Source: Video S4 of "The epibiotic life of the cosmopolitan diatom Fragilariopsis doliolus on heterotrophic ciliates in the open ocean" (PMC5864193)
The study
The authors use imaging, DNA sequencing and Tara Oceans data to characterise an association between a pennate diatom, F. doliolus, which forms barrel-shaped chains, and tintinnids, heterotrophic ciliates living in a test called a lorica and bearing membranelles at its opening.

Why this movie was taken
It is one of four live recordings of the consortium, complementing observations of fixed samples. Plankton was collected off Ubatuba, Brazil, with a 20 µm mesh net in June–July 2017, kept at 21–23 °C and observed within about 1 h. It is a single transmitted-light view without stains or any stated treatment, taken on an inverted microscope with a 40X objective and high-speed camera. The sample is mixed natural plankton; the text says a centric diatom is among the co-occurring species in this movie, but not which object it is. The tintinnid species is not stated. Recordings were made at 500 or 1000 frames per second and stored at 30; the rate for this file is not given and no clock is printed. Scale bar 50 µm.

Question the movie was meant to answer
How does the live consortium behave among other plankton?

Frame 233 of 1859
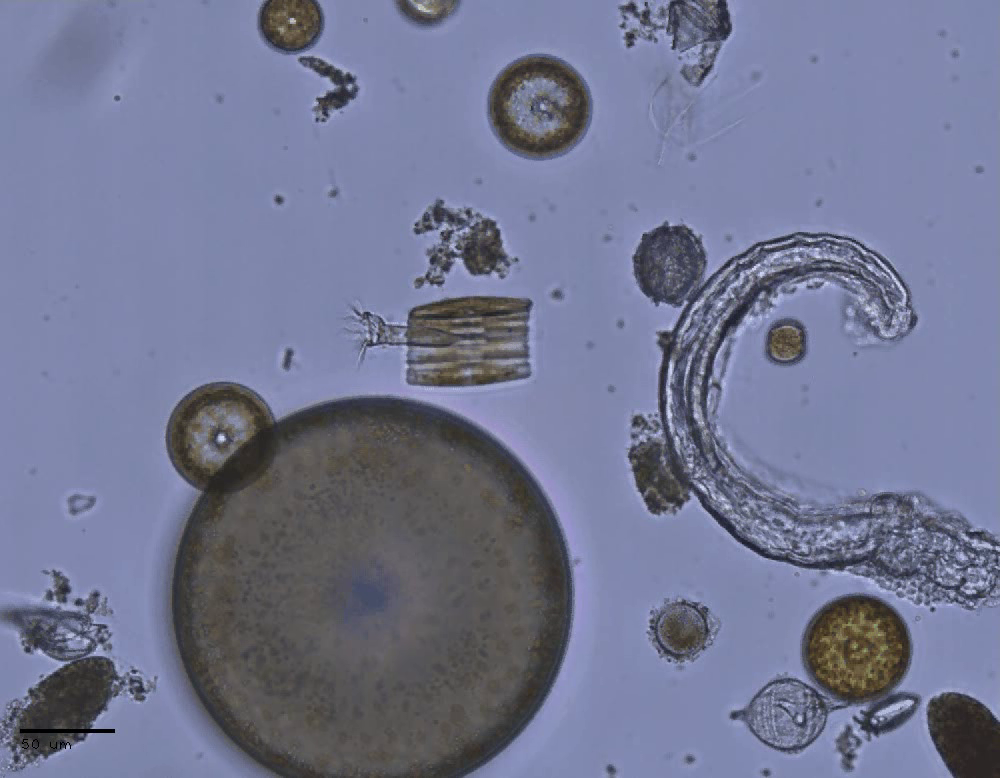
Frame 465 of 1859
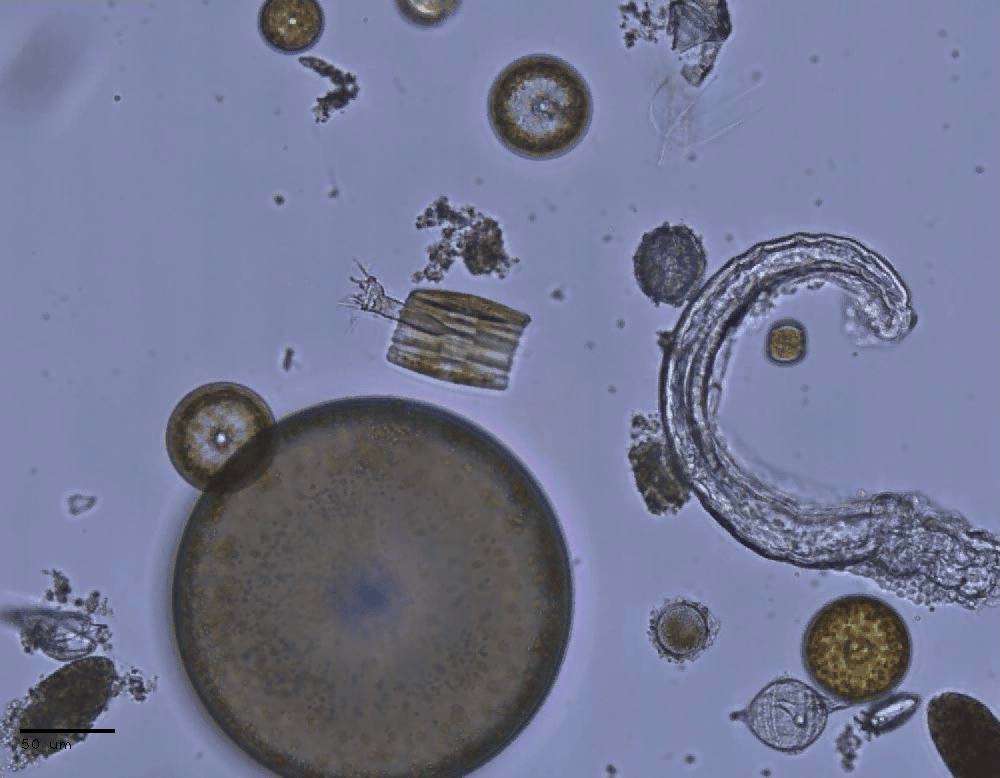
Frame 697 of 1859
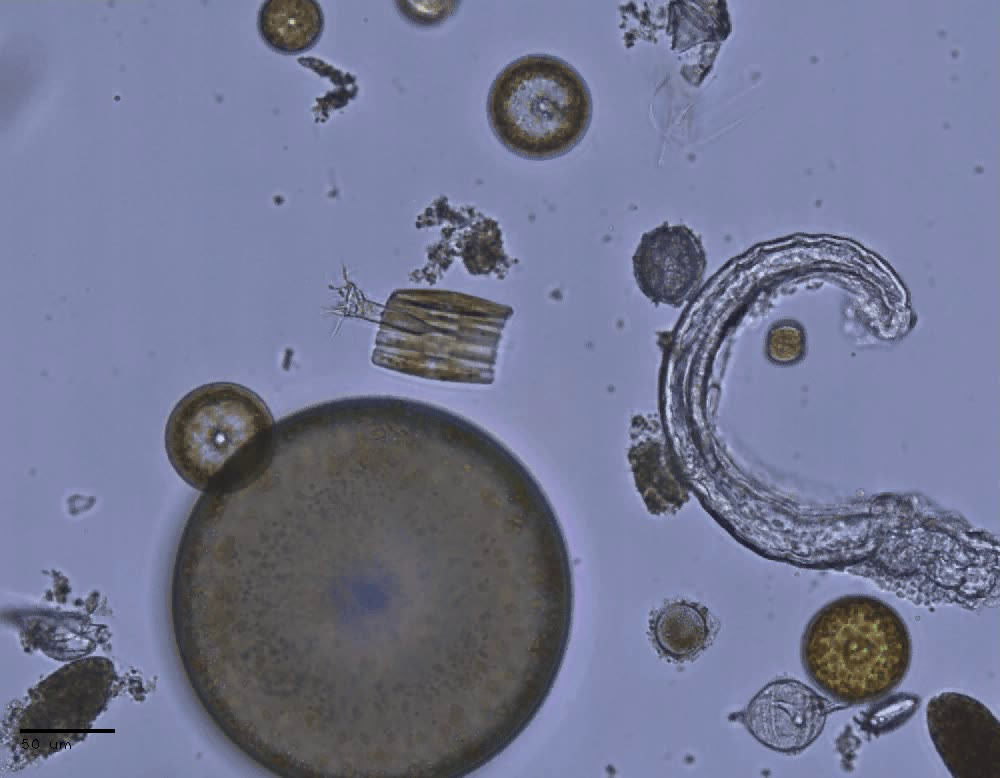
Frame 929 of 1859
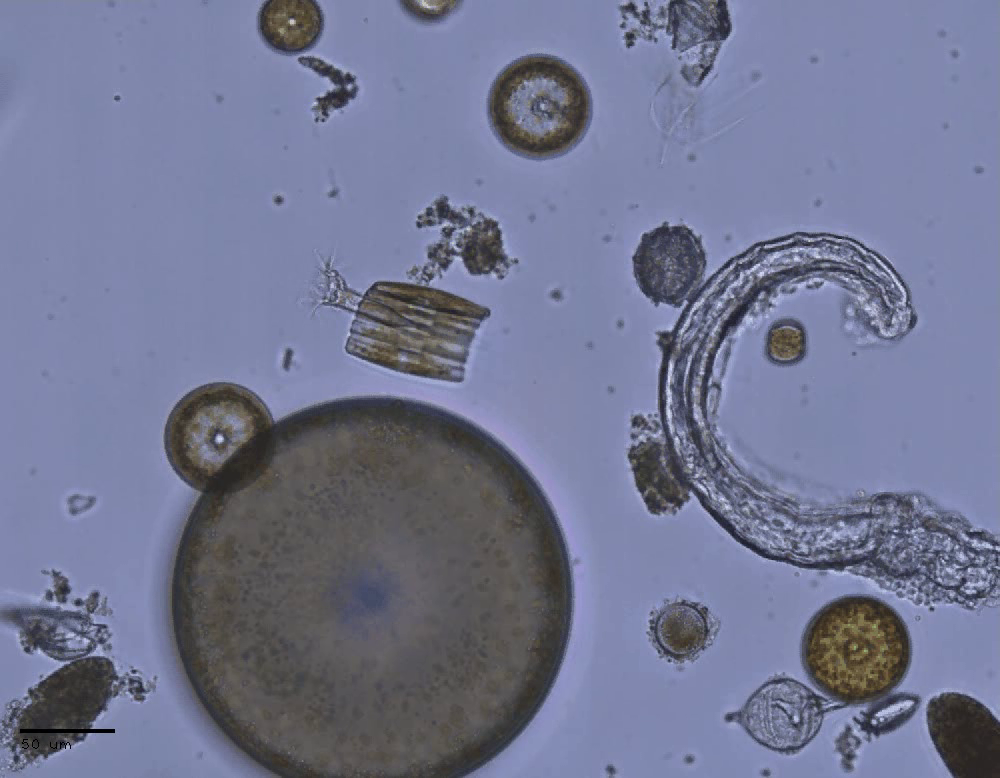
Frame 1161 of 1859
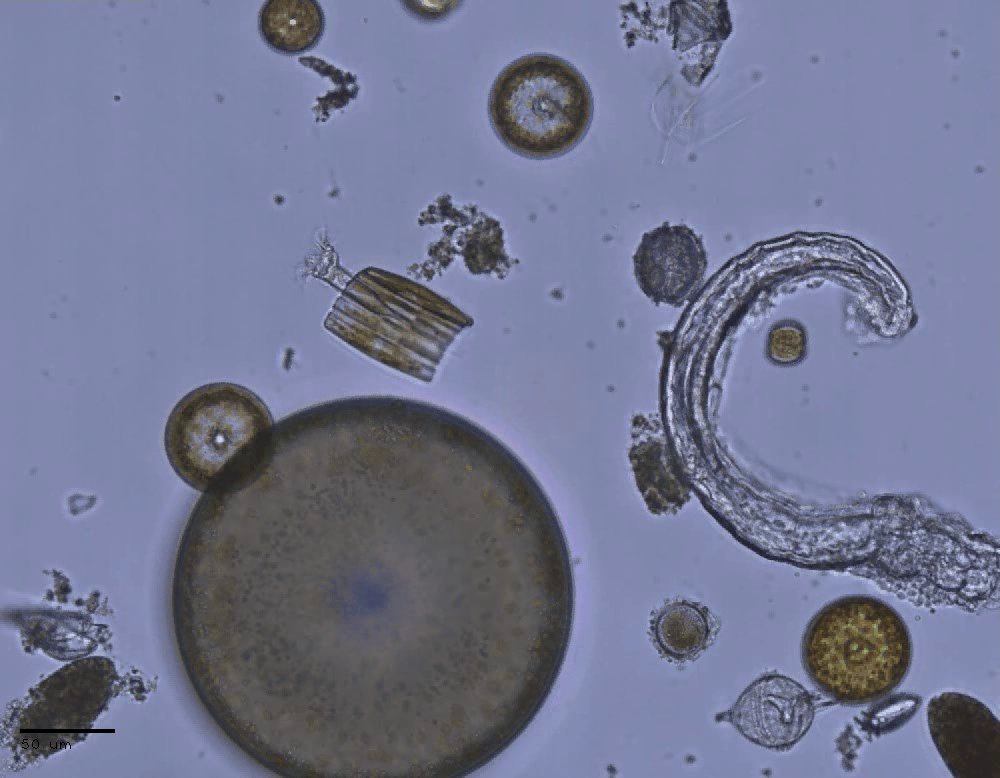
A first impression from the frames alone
Large speed change at a nearly fixed membranelle rhythm. Seen and measured in the notes: the same rigid load creeps at 233-465 and cruises at about 0.2 µm per frame after about 1490, yet the membranelle cycle only shortens from about 20 to 18 frames. Travel per cycle rises from about 0.5 to 3.6 µm. Inference: the ciliate, or its surroundings, changes how far each beat carries the pair, through stroke direction, synchrony across the crown, or release from drag by the disc, aggregate or glass. The gap to the disc keeps growing after 1565 without any gain in speed, so disc drag alone cannot set the cruise speed. The background does not explain this separation of rhythm and thrust.

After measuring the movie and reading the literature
Tintinnid changes speed while its beat barely changes
A tintinnid carrying a barrel of diatoms backs off, crawls and then swims fast forward while its membranelle rate changes only modestly, most likely as recovery from a backing-off reaction, although the change of stroke itself could not be shown.

The missing proof comes first. I could not show that the membranelles change stroke direction. A flow measure that works on synthetic bars gave backward S2 the same sign as forward S1, and mixed signs in S3. Crown reach, which first looked supportive, did not differ between fast and slow swimming by a second measure. The mechanism therefore rests on behaviour and analogy.

The observation holds for one consortium in S4. Forward speed rises about 8-fold, from about 0.025 to 0.21 µm per frame, while the beat period shortens from about 21 to 17.7 frames; travel per beat grows from about 0.5 to 3.7 µm. Background and a static diatom lack the rhythm. An alias would shrink the fractional frequency change, not enlarge it. Frequency and speed are not independent, however: they correlate at 0.88 in S4 and 0.72 in S3. They are disproportionate.

The first reader missed what precedes the crawl. The pair ran forward at up to 0.17 beside the disc at frames 40-100, then reversed, peaking at -0.22 near 137, and passed through zero by about 240. The crawl is thus the tail of a backing-off reaction. Disc drag does not explain it, nor does pitch.

The disproportion repeats in 2 of 3 other movies. S3 shows two reversals at a Ceratium horn and also opens in backward motion; two of these three backward phases recover to above 0.2 and one stops at 0.06. Only 14 of 40 S3 windows gave a usable beat, ranging over 30%, and the reversal peaks are not among them. In S1, in open water, axial speed rises four-fold, total speed only about two-fold, and the beat 6-9%. S2 is spoiled by overlapping chains.

The best explanation is recovery from an avoiding reaction (about 75%), with graded stroke direction as its likely but untested means (about 55%). Contact probably adds to the final rise: the debris aggregate is displaced by up to 1 µm until the pair clears it at about 1480, and the crown tilts out of focus meanwhile. The long S4 plateau is unexplained.

The passages read in the source paper describe swimming and turning but give no speed or beat; Figs 1 and 2 are still images. In Paramecium, velocity does not simply follow frequency and reversal occurs at minimum frequency. What is left as new is the paired measurement in a loaded tintinnid. Full-rate film with tracer beads through one reversal in a deep chamber would decide the mechanism.

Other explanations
1. Contact drag from the aggregate or glass: contributor to the last speed rise about 50%; sole cause about 12%. For: barrel beside or touching the aggregate about 1000-1480; aggregate displaced 1-2 px (up to about 1 µm), partly relaxing later; speed dips near 1135 and 1320, plateau at about 1480 as it clears; crown defocus and barrel foreshortening from about 1200. Against: 0.17 at 40-100 in similar focus; drag cannot drive backward motion; the crawl at 250-600 precedes visible contact; S1 accelerates in open water. Height above the glass was not measured.
2. Stroke amplitude or synchrony: about 20% as the main cause, raised because the stroke-direction test failed. Against: crown activity falls as speed rises (rho -0.83 in S4, -0.79 in S3), partly defocus; coherent fraction is 0.21-0.30 outside the reversal. For: beat-locked barrel surge is larger in the cruise (0.24 px) than in the crawl (0.13), though lowest between them (0.06).
3. Frequency itself: contributes, given its correlation with speed, but an 18% rise cannot give an 8-fold speed change unless thrust is steeply nonlinear.
4. Disc drag: under 5%; the early fast run was beside the disc.
5. Hidden vertical swimming: under 5% in the crawl.
6. Alias hiding a large frequency change: under 3%.
7. Drift: rejected; disc shift 0.4 px or less, debris at most a few px.

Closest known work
PMC8208649 (passages opened), nearest: in Paramecium, swimming velocity does not exactly follow beat frequency because it also depends on coordination, disrupted when cilia reorient; cilia reverse at the minimum beat frequency. Same: low frequency near zero speed, speed not set by frequency alone. Differs: Paramecium's body cilia, with voltage and calcium control measured.
PMC9946239 (opened): Paramecium model with signed velocity a graded function of ciliary calcium. Differs: no membranelles, no beat rate against speed.
PMC10206458 (opened): Paramecium avoiding reactions at pillars. Differs: in the passages read, no beat measurement, no load.
PMC3867405 (opened): snail larvae, speed uncorrelated with ciliary beat frequency; velum area and position instead. Differs: animal, across individuals.
Left as new: paired speed and membranelle-rate measurements through reversal and recovery in a tintinnid carrying diatoms. None was found in 7 searches; older tintinnid work may lie outside this collection.

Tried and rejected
Threshold segmentation merged the barrel with other objects; replaced by registration. Unskipped S4 frames could not be obtained. Phase-binned stroke reconstruction too coarse. Crown reach as a sign of stroke direction: contradictory, dropped. Flow-skewness test of stroke direction: passes on synthetic bars, fails the backward-swimming control. First run on the other movies ran out of memory at S3; redone. 12 of 26 or more low-quality S3 windows, including all reversal peaks, were excluded for weak beat peaks: of 40 S3 windows only 14 passed, and of 37 S4 windows 28 passed. Tracer flow around the crown was not measured. The barrel touching the horn just before the first S3 reversal was seen but not pursued.

